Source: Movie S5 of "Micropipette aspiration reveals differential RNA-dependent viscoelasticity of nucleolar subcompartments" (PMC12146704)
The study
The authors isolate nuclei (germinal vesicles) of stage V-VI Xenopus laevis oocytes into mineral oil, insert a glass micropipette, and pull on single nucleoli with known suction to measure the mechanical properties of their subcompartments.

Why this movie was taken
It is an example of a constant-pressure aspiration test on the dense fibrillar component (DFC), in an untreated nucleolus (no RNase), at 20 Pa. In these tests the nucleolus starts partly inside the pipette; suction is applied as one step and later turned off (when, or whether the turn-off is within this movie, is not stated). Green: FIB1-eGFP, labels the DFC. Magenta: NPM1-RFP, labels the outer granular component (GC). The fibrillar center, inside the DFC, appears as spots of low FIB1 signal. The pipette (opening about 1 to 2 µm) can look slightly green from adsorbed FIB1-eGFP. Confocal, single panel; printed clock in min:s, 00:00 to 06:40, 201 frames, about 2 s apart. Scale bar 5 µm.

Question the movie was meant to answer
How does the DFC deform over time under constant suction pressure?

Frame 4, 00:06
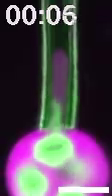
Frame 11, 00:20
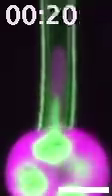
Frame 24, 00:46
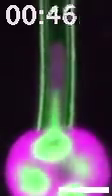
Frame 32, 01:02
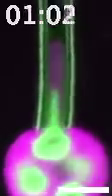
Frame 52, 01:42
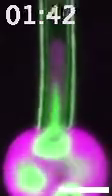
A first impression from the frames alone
The creep is also close to logarithmic in time, which implies no single relaxation time and no true plateau. Seen: tip readings in my notes are about 2.9 µm at 6 s, 3.9-4.0 at 46 s, 4.3 at 102 s, 4.6-4.7 at 176 s, 4.7-4.8 at 210 s and 4.9-5.0 at 400 s. Inference: this is about 0.45-0.5 µm per e-fold of time over nearly two decades. At that slope the 03:30-06:40 interval should add about 0.3 µm, against roughly 0.2 µm observed. The difference is near the reading error, so the late 'hold' may be ordinary slow creep and not an elastic limit. Established: logarithmic or weak power-law creep is typical of networks and soft glassy materials with a broad spectrum of bond lifetimes, as reversible rRNA-protein contacts could give. The summary's exponential with a one-minute time constant is therefore not the only description.

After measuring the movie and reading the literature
Nucleolar core's slow stretch is not logarithmic
In one movie of a frog-egg nucleolus held under steady suction, the dense inner layer slides in along a curve that an exponential of roughly 70-100 seconds with a small slow drift describes better than a logarithm, and whether it ever fully stops cannot be decided.

The question is whether the dense fibrillar component (DFC), held at 20 Pa, creeps logarithmically, which would suggest a broad spread of bond lifetimes and no plateau. The limit comes first: drift of the pipette along its axis cannot be removed from this movie, because the mouth is hidden after about two minutes. The paper's registered images would settle that; I have only its plotted trace. This is also one test on one nucleolus.

The reader's hand readings are about right. The tip advances about 2.3 µm, mostly in 150 s. The slope per e-fold is not constant: it climbs from 0.26 to 0.83 µm and falls to 0.13 after 230 s. A logarithm would give a straight line. In the uncorrected tracks, an exponential of about 73 s leaves 0.085-0.098 µm error against 0.119-0.126 for a logarithm, in 3 of 3 edge definitions. In simulations with the movie's own noise, both laws were recognised in 60 of 60 trials, and the movie sits with the exponentials.

I then repeated everything on 11 track versions, including crude corrections that use the nucleolus edge as a mouth marker. An exponential plus drift beats the logarithm in 11 of 11. The plain exponential does so in 10 of 11. Held-out late data are predicted better by the plain exponential than by the logarithm in 11 of 11.

Several results go against a clean plateau. With the left edge as reference, the logarithm ties the plain exponential in two of three versions. A drift term is favoured in 11 of 11. The late rise is 0.15-0.20 µm uncorrected and statistically above zero, and 0.28-0.35 µm corrected, closer to the 0.35-0.42 µm a logarithm predicts. Some of it coincides with a pipette jump near 380 s. The nucleolus edge itself moves during aspiration, so I trust the corrected values less (inference).

The paper plots this test: Fig. 2H is flat from about 200 to 400 s, and the text says so. In Fig. 3B several of the 13 measurements overrun their fitted plateaus, and the authors state that a third element cuts the error threefold. Movie S2 at 360 Pa shows no plateau, but a logarithm is never its best law. Power-law relaxation is known in another condensate.

Seen: an exponential-type slowing, with a small unresolved tail. Untested: its cause, elasticity and any role of RNA. The logarithmic law is not supported; whether the DFC fully stops cannot be told here.

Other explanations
1. Pure logarithmic creep: loses to exponential+drift in 11 of 11 versions, loses clearly to the plain exponential in 9 of 11 and ties in 2. Overshoots held-out data in 11 of 11. About 8%, kept open by the unknown pipette drift.
2. Power law: worst law tested on uncorrected tracks, 3 of 3 edges. Not run on corrected tracks. About 2%.
3. Stretched exponential, a mild spread of times: exponent 0.87-0.93 for raw tip edges, 0.72-0.96 across all versions; beats log in 11 of 11. Belongs with the best family; about 25% that the spread is real.
4. Slow drift: material creep, or focus change and pipette movement. Pipette walls jump sideways near 380 s and the right wall blurs late. About even.
5. Wrong onset hiding a log law: starting at 10, 20 and 30 s keeps the exponential ahead in every variant tried, but the margin is small with left-edge correction (0.091 v 0.095 µm from 30 s).
6. Geometric stop, such as the FC spot reaching the mouth: untested, about 20%.

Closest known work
PMC12146704 (source; opened, passages plus supplement): nearest. Same movie and curve, single-exponential fit; already says extra elements fit the pooled DFC data better. Does not test log or power laws. What is left as new here is only the negative check that a log law does not beat exponential-type laws in this movie.
PMC12141447 (opened, passages): reconstituted postsynaptic condensate; exponential then power-law stress relaxation, exponent about 0.5, tied to weak bonds in a protein network. Same idea of a broad spectrum; differs in material, AFM method and time range (ms to 10 s).
PMC10933735 (not opened; abstract): model of power-law creep in protein gels.
Six searches returned no measured log or power-law creep in nucleoli; titles and abstracts only.

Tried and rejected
My first draft said the exponential remained better after nucleolus-edge correction; that was tested for one edge only. With three edges, 2 of 3 left-edge versions are ties. The draft also called the exponential's forward prediction best for two edges; a stretched exponential is slightly better for the half-maximum edge. The 25%-height edge was dropped because plug green lies near its threshold. The first GC-front tracker hit the crop limit and was redone. Mouth tracking from wall ends failed. S1 and S9 fits had residuals of at least 0.4 µm-equivalent jumps and are not controls. Fig. 2H and 3B were read by eye, not digitised.

